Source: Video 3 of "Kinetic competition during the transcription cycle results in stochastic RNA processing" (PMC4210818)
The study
The authors use two-colour single-molecule RNA imaging in living human U2-OS (osteosarcoma) cells to study transcription and splicing of a stably integrated, doxycycline-induced human β-globin reporter gene. PP7 hairpins in its second (last) intron bind PP7 coat protein-mCherry (red); MS2 hairpins in its 3′ UTR (exon) bind MS2 coat protein-GFP (green). RNA still carrying the intron can appear in both colours; spliced RNA only in green. The coat proteins are made constitutively.

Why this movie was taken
It is part of the basic description of the reporter cells; no drug treatment or U2AF1 transfection is mentioned. Widefield imaging used high laser power and a short exposure (50 ms) so that movement of single RNAs could be followed. Left panel: merge (intron red, exon green); centre: intron channel; right: exon channel. The paper identifies the bright nuclear spot present in both colours as the reporter's transcription site. Frame interval and scale are not given; no clock or scale bar is visible.

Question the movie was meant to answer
Can RNAs away from the transcription site be seen moving, in which channel or channels, and in which parts of the cell?

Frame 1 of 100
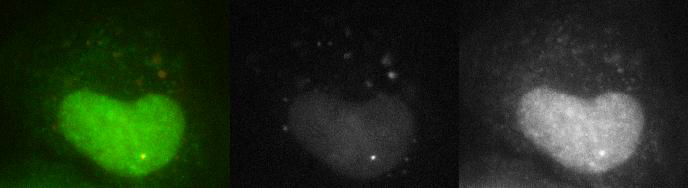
The cell is transcribing its β-globin reporter: one spot inside the nucleus carries both PP7-mCherry and MS2-GFP, marking the gene with nascent transcripts attached. RNA polymerase II makes the intron's PP7 hairpins first and the 3′ UTR's MS2 hairpins later, so a spot with both labels means that polymerases have reached the 3′ UTR while intron RNA is still present there, unspliced or just excised. Normally the spliceosome removes the intron, which is debranched and degraded, while the mRNA diffuses through the nucleoplasm and is exported through nuclear pores, keeping only its MS2 label.

Unbound coat protein fills the nucleus, probably because it carries a nuclear localization signal, and this haze hides single RNAs. MS2-GFP still shows fainter nucleoplasmic grains that could be released transcripts, whereas the intron label shows no clear nuclear spot besides the gene. In the cytoplasm, many faint MS2-GFP puncta fit exported mRNAs. A few brighter PP7-mCherry puncta beside the nucleus could be unspliced RNA that escaped, but mCherry accumulating in lysosomes, or autofluorescence, seems likelier.

One frame cannot show movement. The coming frames will test which spots move as free RNAs should, in which channel, and on which side of the nuclear envelope.

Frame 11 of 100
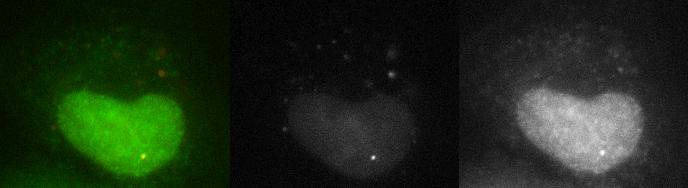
The gene keeps transcribing at a fixed place: the site holds its position in the nucleus and both labels throughout, as expected for a locus tethered in chromatin. Around it, the MS2-GFP grains in the nucleoplasm form a new pattern at almost every moment. One just beside the gene, for instance, shows at some moments and not at others. This fits released mRNAs diffusing and crossing the thin focal plane, although none can be followed against the haze, and noise in the unbound protein contributes. In the cytoplasm, the faint MS2-GFP puncta also keep rearranging, as mobile exported mRNAs would.

The intron label behaves differently. No PP7-mCherry spot appears in the nucleoplasm away from the gene, so there is no sign yet of unspliced RNA leaving it. In the cytoplasm, the brightest PP7 bodies stay near their places, one blurring as it leaves focus, but two small puncta beyond the nuclear indentation move clearly: they lie side by side, come close together, swing round each other and end well apart. The brightest body has an MS2-channel partner, so unspliced RNA remains possible, but its persistence fits a lysosome or autofluorescent granule better. The moving pair is probably small vesicles of a similar kind.

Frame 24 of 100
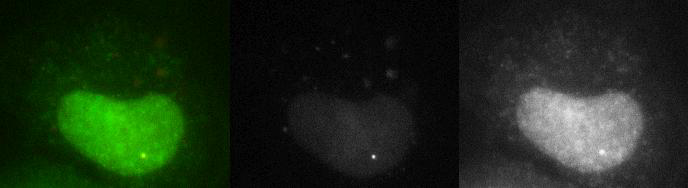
Transcription continues at the gene without a visible change of state. The locus stays in place with PP7 and MS2 labels together, and the small ups and downs of its MS2 signal are no larger than the moment-to-moment flicker, so they cannot be read as transcripts being finished or released.

The MS2-GFP grains in the nucleoplasm keep changing, still fitting mobile mRNAs without giving a traceable path. A broad MS2-GFP patch near the nuclear indentation, by contrast, holds its place. It is too large and steady to be a single RNA, and is probably unbound coat protein concentrated in a nuclear compartment such as a nucleolus, or a thicker part of the nucleus.

In the cytoplasm, the brightest PP7 punctum gradually fades and spreads almost in place, and its MS2-channel partner fades too, while the gene stays sharp. That suggests an organelle drifting out of focus, perhaps with bleaching, more than a diffusing RNA. No PP7 spot is convincingly seen leaving the gene.

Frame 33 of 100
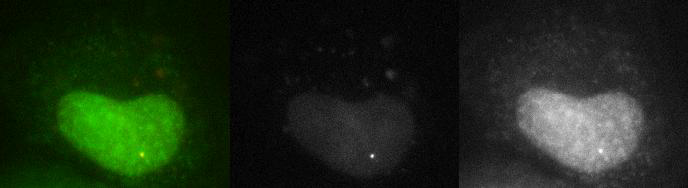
The reporter gene stays active and anchored. PP7 and MS2 labels remain together, and the site makes only a tiny shared shift, probably confined chromatin movement or slight drift of the cell. Its MS2 spot looks broader at one moment and tighter at the next, within the usual flicker, so no release of a transcript can be read from it.

The intron label adds some detail in the cytoplasm. The larger PP7 puncta keep their places, but the small ones in the row beyond the indentation change their arrangement: one member of the earlier pair moves into line with its partner, and what had looked like a single neighbour now shows as two. The brighter punctum beside the nuclear envelope dims to about half without leaving its place. Small lysosomes or endosomes moving about would explain this, though escaped intron-containing RNA cannot be excluded. None is seen crossing from the nucleus, and the nucleoplasm still shows no PP7 spot away from the gene.

MS2-GFP grains and cytoplasmic puncta go on rearranging, still consistent with mobile spliced mRNA but not traceable individually.

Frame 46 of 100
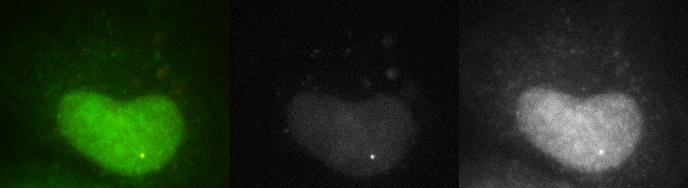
The reporter gene goes on transcribing from its anchored position with PP7 and MS2 together. Measured against the nuclear haze, its PP7 signal falls by about a tenth, slowly enough to stand out from the flicker, while MS2 shows no matching change. Less intron RNA at the gene would do this, through fewer new introns or faster removal, but a small focus or bleaching effect is possible and no release is seen. The MS2-GFP grains in the nucleoplasm keep changing without a traceable path, and one appears beside the gene for a single image without a PP7 partner, still fitting mobile spliced mRNA. The nucleoplasm shows no convincing PP7 spot apart from the gene.

The clearest motion is in the cytoplasm, where two small PP7 puncta from the row beyond the nuclear indentation draw together to about half their spacing and shift slightly sideways. Their persistence and short steps suggest small lysosomes or endosomes, probably tethered to the cytoskeleton, though slow intron-containing RNA cannot be excluded without the frame interval. The larger PP7 bodies stay put. Another small PP7 punctum sits just outside the nuclear edge at several moments, but nothing is seen crossing the envelope, so its position alone does not show export of unspliced RNA.

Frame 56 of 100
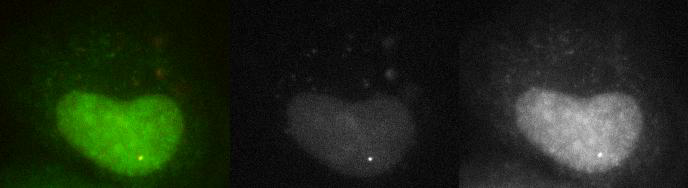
The reporter gene keeps transcribing, and its locus now shows its motion more clearly. The site, carrying PP7 and MS2 together, steps back and forth and then, late in the interval, moves toward the nearest nuclear edge, ending about one width of its PP7 spot from where it began. The nuclear outline shifts far less, so most of this is movement within the nucleus rather than cell drift, as a locus jiggling on a chromatin tether would show. Neither label rises or falls beyond the flicker.

MS2-GFP grains appear briefly in the nucleoplasm, including one close to the gene and another in the lobe above it, and are gone by the next few images. No PP7 partner is visible, which fits fast-moving spliced mRNA, though noise in unbound protein could contribute and release itself is not seen.

In the cytoplasm, MS2 puncta rearrange throughout. The large PP7 bodies stay put while the small ones shift slightly, and the punctum at the nuclear edge grows fainter but keeps its place. With no track across the envelope, vesicles remain likelier than exported unspliced RNA.

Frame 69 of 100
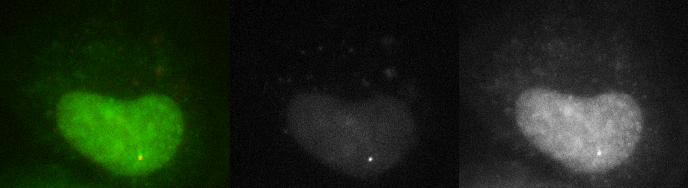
The cytoplasmic PP7 puncta give the clearest motion. In the row beyond the indentation, the two that earlier drew close together move apart over several successive images, to about three times their former spacing. Such gradual separation suggests vesicles moving independently, perhaps along the cytoskeleton, although slow intron-containing RNA remains possible. The PP7 punctum at the nuclear edge stays faintly visible in its place, and no crossing is seen.

The gene keeps both labels. After its shift toward the nearest nuclear edge it stays there for most of the interval and is still close by at the end, as a locus confined by chromatin might. Its MS2 spot briefly broadens to one side while PP7 stays compact, then tightens again. A nearby spliced mRNA could do this, but so could the usual flicker. The broad MS2 patch near the indentation softens and then stands out at nearly the same place, fitting a nuclear structure or local thickness more than an RNA.

MS2 grains still rearrange in nucleus and cytoplasm. Slightly fewer cytoplasmic puncta stand out, but the difference is within their variation from image to image, so it does not show mRNA loss.

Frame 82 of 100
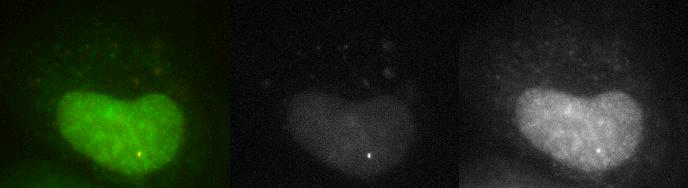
The clearest movement is again cytoplasmic. The paired PP7 puncta to one side of the nucleus shift outward, partly back, then outward again, ending as one blurred spot that may be two overlapping. A back-and-forth course fits vesicles moving along the cytoskeleton better than transport away from the gene. Another small PP7 punctum, just beyond the indentation, keeps its place with an MS2-channel partner, and the two moving puncta in the row have faint partners too. Unspliced RNA would carry both labels, but such long persistence fits lysosomes or autofluorescent granules better. MS2 puncta that coincide with PP7 should therefore not be counted as spliced mRNA.

Many other cytoplasmic MS2 puncta, without PP7, keep rearranging from one image to the next, as mobile exported mRNA would.

The gene keeps both labels and moves back from its displaced position by nearly its own width, much of it in one step at the start, while the nuclear edge hardly moves, supporting tethered chromatin motion. Its PP7 signal recovers somewhat against the nuclear haze, which could mean more intron RNA at the site, while its MS2 changes remain flicker. MS2 grains in the nucleoplasm still change without a track, and no PP7 spot is seen leaving the gene.

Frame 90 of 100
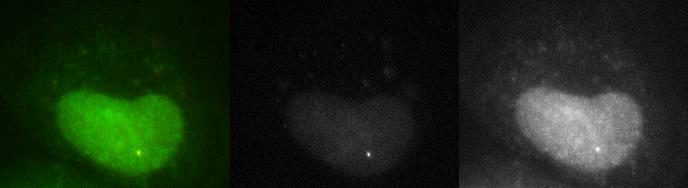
The clearest motion is again cytoplasmic, and part of it reverses. The blurred PP7 spot to one side of the nucleus, which had moved outward, holds its place and then shifts back toward the nucleus. In the row beyond the indentation, the two PP7 puncta that had moved apart now draw steadily closer again, losing about a third of their spacing. Reversals like these fit vesicles moving along the cytoskeleton better than RNA travelling steadily out from the gene, although slow intron-containing RNA remains possible. The larger bodies and the punctum near the indentation stay put.

The gene remains active with both labels. It steps sideways by less than its own width and returns, as tethered chromatin would, while the changing outline of its PP7 spot is within the usual flicker.

MS2 puncta keep rearranging in the cytoplasm, consistent with mobile exported mRNA. The nuclear MS2 grain and broad patch soften by the end, probably through a small focus change. No PP7 spot leaves the gene.

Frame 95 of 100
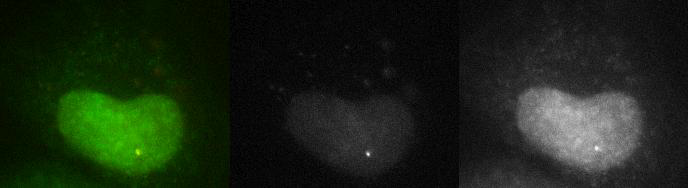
The cytoplasmic PP7 puncta to one side of the nucleus settle an earlier question: the blurred spot that had shifted back toward the nucleus soon shows as two small puncta, lying side by side by the end. This supports two overlapping particles, probably vesicles, rather than one changing body. The large PP7 bodies stay put, and no punctum is seen crossing the envelope.

The gene keeps both labels and moves by less than its own width, partly returning. Its PP7 spot lengthens along one diagonal, most clearly midway when it is about one and a half times as long as wide, and remains slightly drawn out. The MS2 spot does not stretch with it. Intron RNA spread a little apart within the site, or unspliced RNA beginning to leave, could do this, but nothing separates, and noise or a focus difference between the channels cannot be excluded.

MS2 puncta keep rearranging in the cytoplasm, in about the same number, still fitting mobile spliced mRNA. The nucleoplasm shows no PP7 spot away from the gene.

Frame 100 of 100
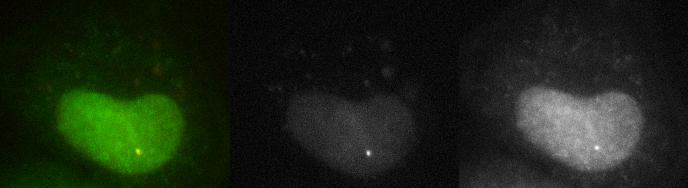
The gene is still transcribing at the end, held in place with both labels. Its PP7 signal, measured against the nuclear haze, reaches its highest level of the movie, so intron RNA at the site may be increasing. Its drawn-out PP7 spot becomes compact midway and then lengthens slightly again, with nothing separating, so that shape gives no evidence of unspliced RNA leaving. Several compact patches and a diagonal band in the nucleus are faintly shared by both coat proteins. In the study's other movies of this reporter both coat proteins mark nucleoli, so the patches are probably nucleoli, while the line-like band may be a fold.

In the cytoplasm, the MS2 puncta appear in new arrangements without a lasting change in number. The large PP7 bodies stay put and the paired small puncta remain close.

Overall, this movie shows changing MS2-only grains and puncta in nucleus and cytoplasm, as mobile spliced mRNA would produce, though no single path was traced. No PP7 spot was seen leaving the gene; the cytoplasmic ones are probably vesicles. Splicing before release would explain this, but faint or fast unspliced RNAs could be missed.

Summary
This cell transcribes a β-globin reporter from one gene. RNA polymerase II makes the intron's PP7 hairpins before the 3′ UTR's MS2 hairpins, so both labels together mark nascent RNA with intron RNA still at the site. Normally the excised intron is degraded, while spliced mRNA, keeping only MS2, diffuses and leaves through nuclear pores.

The gene carries both labels from frame 1 to frame 100. No shutdown or release is seen, but its PP7 signal, measured against the nuclear haze because the image is rescaled to its brightest spot, falls by about a sixth between frames 25–32 and 57–72, then rises by about a quarter by the end. MS2 shows no matching trend. The gene shifts by nearly one width of its PP7 spot (frames 53–58), returns (69–73) and then drifts on, while the nuclear outline hardly moves. MS2-only grains rearrange in the nucleoplasm and MS2-only puncta in the cytoplasm throughout, as mobile mRNA would. In the cytoplasm, large PP7 bodies stay put while dimming or blurring. Small ones converge (frames 33–46), separate (56–69) and close up again (82–90), more like vesicles than exported RNA. With no clock, speeds and durations remain unknown.

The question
Partly. The MS2 exon channel shows changing grains in the nucleoplasm (examples in frames 1–11, 44 and 46–56). Bright flecks there greatly outnumber equally strong dark ones, so they are not noise alone, and most are gone by the next frame. In the cytoplasm about half of the detectable MS2 puncta lie on PP7 puncta and are probably granules. The rest carry MS2 only and mostly rearrange from frame to frame. These MS2-only spots fit spliced RNAs moving in both compartments, but I could not follow one RNA along a path.

The PP7 intron channel shows no convincing spot in the nucleoplasm away from the gene. Faint one-frame flecks are somewhat commoner near it, but they are too weak to call RNA, and a PP7 spot below roughly a tenth of the gene's brightness would be missed. The moving cytoplasmic PP7 puncta are probably vesicles. The movie therefore shows mainly spliced RNA away from the gene, but does not prove that introns are always removed before release: the study's faster confocal Video 5 reports a transient population of unspliced RNA diffusing away from the site. This movie shows no export event.

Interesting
1. Small cytoplasmic PP7 puncta converge, separate and reverse (frames 33–90), while large bodies stay, and several have MS2-channel partners. They may be endosomes and lysosomes holding mCherry, which keeps fluorescing in lysosomes (PMC3931630), or autofluorescent granules. Motion fairly sure, identity moderate. Test: lysosome dye, cells without doxycycline or reporter, intron FISH, nocodazole.

2. The gene moves within the nucleus (most clearly frames 53–73) and ends about one and a half widths of its PP7 spot from its start after the nucleus's own shift and rotation are removed. Tethered chromatin motion is likely for the back-and-forth steps; the slow net part could be deformation of the nucleus or a change of depth. Test: track it against a second labelled locus, with and without transcription inhibition.

3. Relative to the nuclear haze, the gene's PP7 signal only varies, while the brightest PP7 body falls to about a quarter, much of it in frames 14–22. New transcripts and exchange of coat protein may replenish bleached label at the gene, whereas material in organelles is not renewed. Low confidence, since the body also blurs and the gene's MS2 spot narrows over the movie, both pointing to a focus shift. Test: image in three dimensions, bleach the gene spot and measure recovery with and without a transcription inhibitor.

